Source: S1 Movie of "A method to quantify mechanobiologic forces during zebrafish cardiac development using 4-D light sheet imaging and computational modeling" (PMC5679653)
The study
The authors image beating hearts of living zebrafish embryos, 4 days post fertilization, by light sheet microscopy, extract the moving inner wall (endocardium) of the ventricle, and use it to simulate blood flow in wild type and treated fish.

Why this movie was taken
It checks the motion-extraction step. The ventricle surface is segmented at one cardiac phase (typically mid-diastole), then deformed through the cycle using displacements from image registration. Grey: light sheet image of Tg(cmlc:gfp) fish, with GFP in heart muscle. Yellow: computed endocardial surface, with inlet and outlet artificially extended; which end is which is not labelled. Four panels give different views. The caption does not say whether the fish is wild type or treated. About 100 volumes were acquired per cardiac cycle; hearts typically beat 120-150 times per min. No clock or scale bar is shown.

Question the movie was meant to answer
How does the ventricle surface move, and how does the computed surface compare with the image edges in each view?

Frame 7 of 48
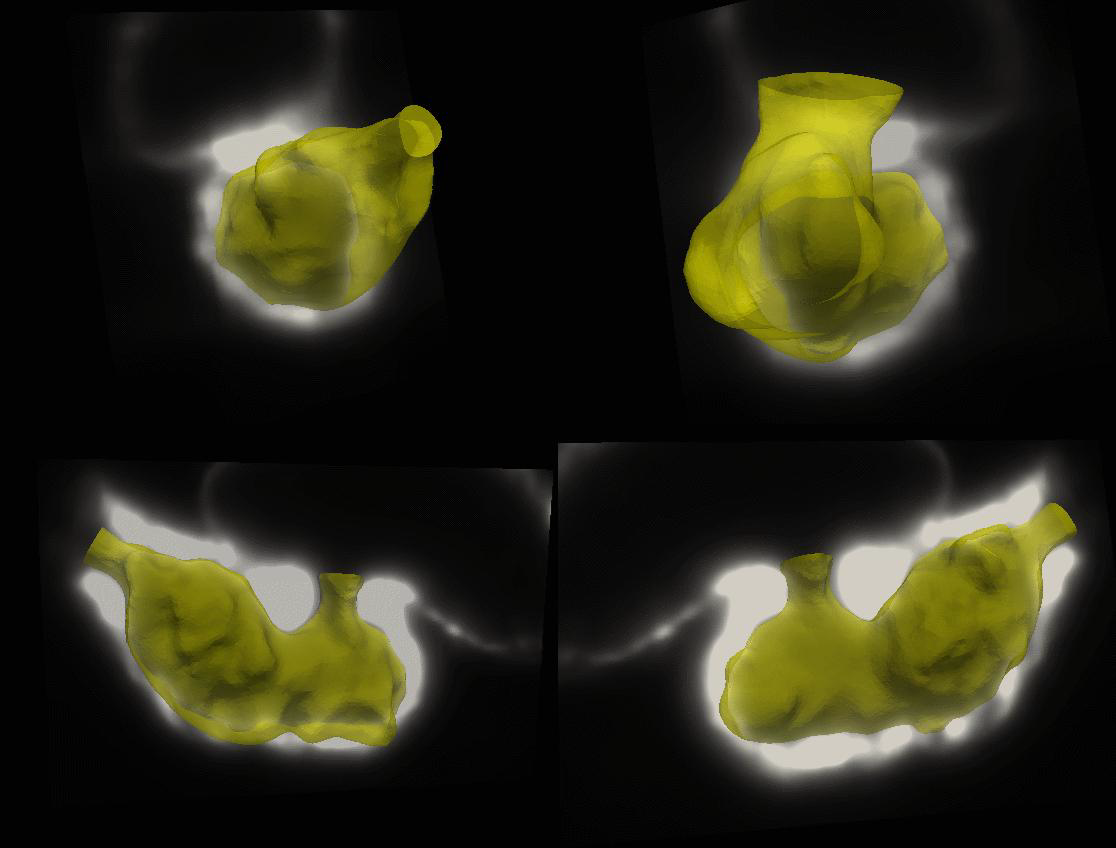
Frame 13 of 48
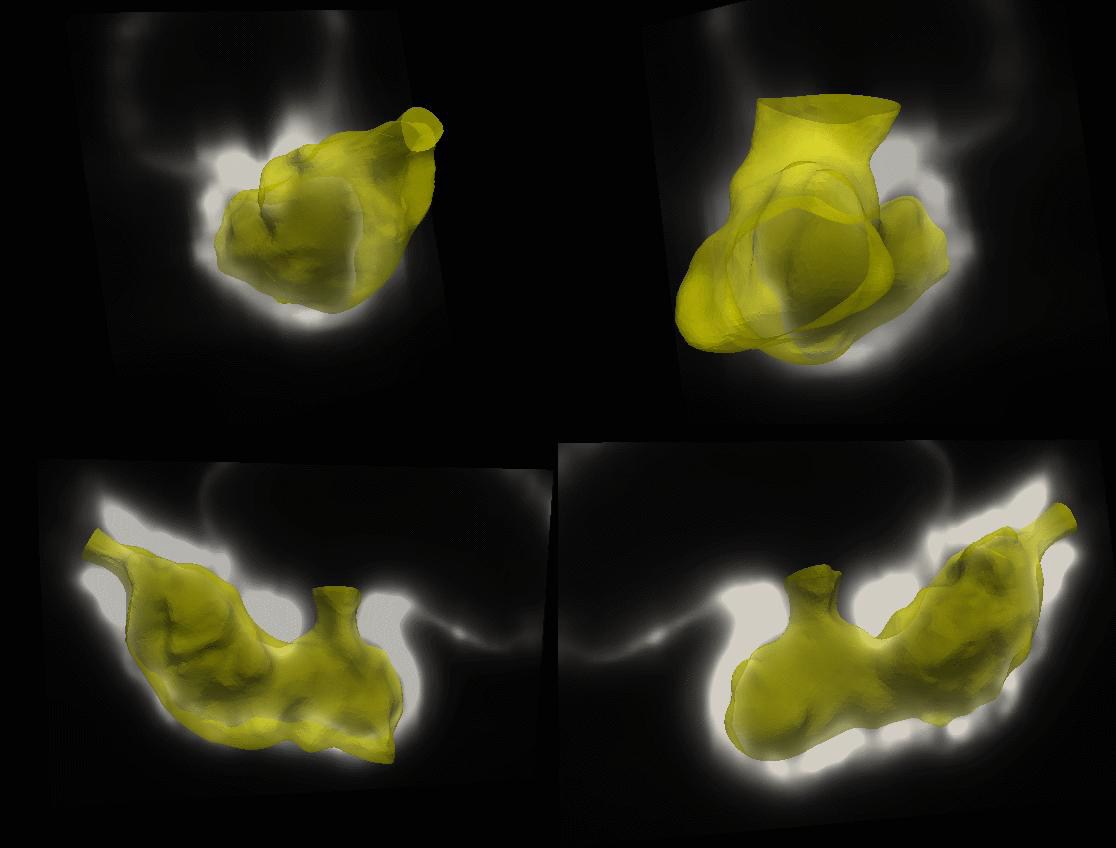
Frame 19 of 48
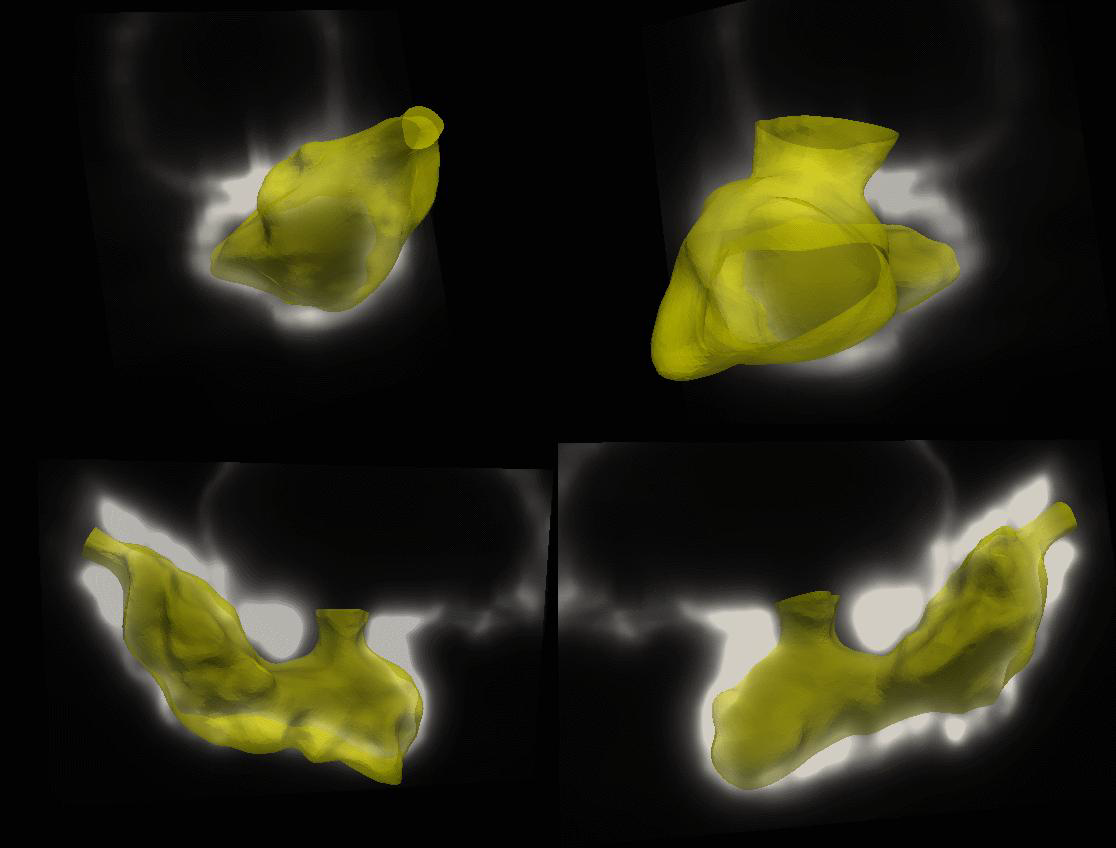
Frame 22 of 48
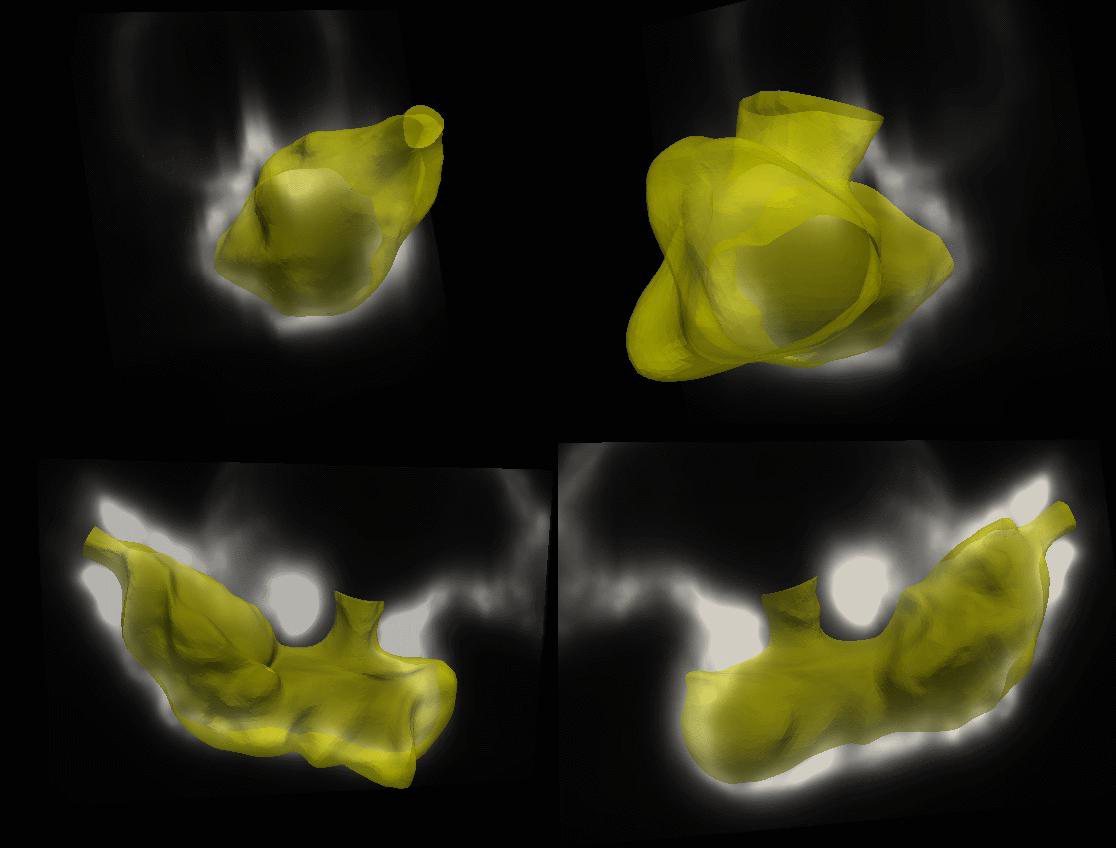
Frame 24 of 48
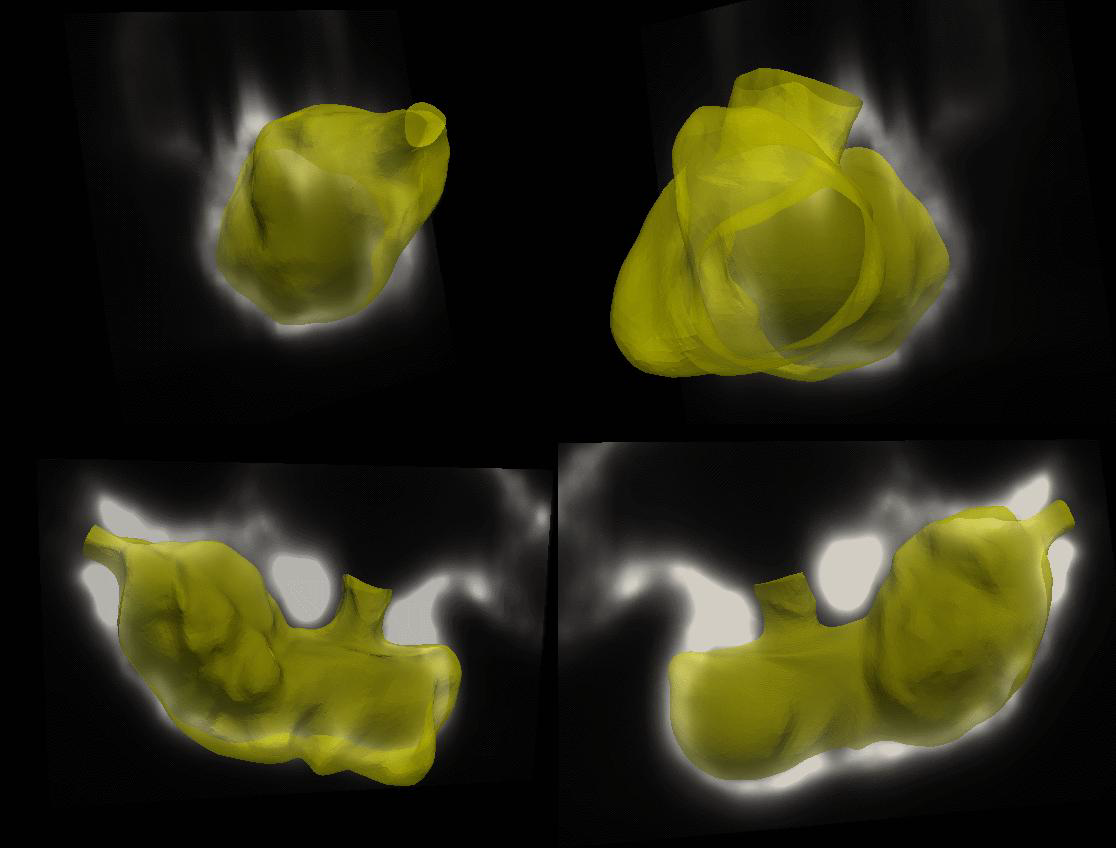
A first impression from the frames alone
The inlet broadens and the outlet is nearly at its narrowest while the lumen is still shrinking. Frames: between about frames 9 and 17 the lumen loses its last area. Meanwhile the outlet neck slims towards its minimum and the inlet neck, between the two muscle masses, becomes broader. Established: backflow through the atrioventricular canal occurs in zebrafish hearts at early stages and becomes smaller as valves mature. Inference: the last blood displaced may move into the bulging rounded end, leave slowly through the narrow outlet, or leak back through the inlet. Simple stretching of the inlet as it descends into the chamber could also broaden it with the valve still closed. Neither valve nor blood is visible, but a simulation with prescribed opening times would be sensitive to this window.

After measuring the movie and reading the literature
Heart inlet widens while ventricle is nearly empty
In one averaged heartbeat of one 4-day zebrafish, the muscular gap around the ventricle's inlet widens by about a third or more at the end of contraction while the outlet sits near its narrowest, but the paper's own volume curve is almost flat then, so nothing shows that blood leaks backwards.

The first reader saw the ventricle finish emptying while its inlet broadened and its outlet neared its narrowest, and wondered whether blood leaks back. The decisive tests, leaflet imaging, red-cell tracking and true mesh volume, cannot be run on this movie, which shows one phase-averaged beat of one fish.

The inlet and outlet geometry is real. The central neck is the inlet, as the paper's arrows show. Between frames 9 and 17 its mesh width grows from 32 to 41 pixels in one lower view and from 44 to 52 in the other. The gap between the bright muscle masses, measured in the grey image outside the mesh, grows by 36% and 44%, with jitter under one pixel. A near-orthogonal view does not widen, so the canal spreads along one axis and its area is unknown. The outlet had done 71 to 88% of its narrowing by frame 9.

"Still shrinking" is weaker. Silhouettes lose 7 to 14%, about 5% of end-diastolic volume by a rough proxy. The published wild-type volume curve fits the movie closely (0.024 rms, against 0.12 or more for two treated fish) and changes only from 0.394 to 0.392 in this window; the loss is no larger than the proxy's worst misfit. Simulated shear, kinetic energy and dissipation are also near their floors in that phase. That meets the reader's own refutation test on the published curve and argues against a sensitive window. It does not test backflow, because the model shuts the inlet throughout systole.

What opens the ring? In systole the gap rises with descent of the ring toward the apex (r=0.98 and 0.99), but frame-to-frame changes correlate weakly (0.31 and 0.34), and over frames 19 to 23 the gap still widens while the rim moves back up. At the same height it is wider in filling than in ejection. Passive stretching with closed leaflets remains the best account of frames 9 to 17, at about 60%; earlier relaxation of canal muscle is the main rival. Both are inferences.

Backflow is possible but unsupported. The authors call the leaflets fully developed at this age, in a movie that I could not open. Earlier work places strong reversal on days two and three, reports end-systolic reversal at day three, and finds it reduced at 110-120 hours. The source's Fig 3c already shows the broad inlet and narrow outlet at end-systole without comment. Only the time course is left as new, from one heart. Interest is low.

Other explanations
1. AV-canal muscle relaxes before the ventricle (a sphincter-like sequence), opening the ring ahead of filling. About 25%, and it may coexist. FOR: the gap keeps growing after the rim turns back; hysteresis against rim height; tightest around frames 39-44. AGAINST: no calcium or tension readout; atrial inflow could explain the part after frame 19.
2. Real backflow through the inlet. About 7%. FOR: flow reversal at end-systole is reported at 3 dpf (PMC8284633); silhouettes shrink while the outlet is narrow. AGAINST: flat published volume leaves little to leak; authors report fully developed leaflets and normal valve function at 4 dpf; a muscle gap is not a leaflet gap. Not excluded.
3. Registration, slicing or drawing artefact. About 8%. FOR: neck ends are artificially extruded; the grey section is one plane through moving tissue; the orthogonal view does not widen. AGAINST: the raw grey gap widens more than the mesh, in two views.
4. Blood shifts into the rounded end at constant volume. The lower corner bulges down, compatible with this, but it was not measured separately and does not compete with the above.

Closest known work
Nearest: PMC5679653 (source, opened). Same heart; Fig 3c has the end-point geometry and Fig 5b the flat volume. Left as new: only the time course of the ring in one heart.
PMC8284633 (opened, passages): zebrafish 3 dpf; flow reversal across valves at end of systole and diastole, large displacement toward apex and AV canal. Same phase and structure; younger, tracks cells, no neck width in the passages read.
PMC2773122 (opened, passages): AV reversal most pronounced on days 2-3; at least one well-developed leaflet in all wild types by 96 hpf. Flow timing, not ring width.
PMC3751826 (opened, passages): 2-D moving-wall model; AV regurgitation in ventricular systole early, reduced at 110-120 hpf. Stages bracket this one.
PMC9203006 (opened, passages): zebrafish ventricle model with the same alternately closed inlet and outlet; no ring time course in the passages.
PMC11346936 (opened, passages): medaka; reversal at AV canal and outflow; another species.
PMC8794269 (opened, passages): AV flow profiles including reversing flow in klf2 mutants; no ring width in the passages.

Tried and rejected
Mesh widths near the rim were unreliable at frames 21-30, because the tilted rim made the tracker catch a corner, and failed at frame 10 in lower-left. The low-threshold gap jumped at frame 25 (27 px). Muscle-mass areas were rejected because the left mass merges with the outflow wall in most frames. Silhouette volume is a proxy only; its worst misfit to the published curve (0.055) equals the loss in question. Descent as the sole driver was weakened by increment correlations and by continued widening while the rim rises. Two searches for AV ring timing returned nothing matching in zebrafish. AG1478 and gata1aMO were rejected as the fish shown.

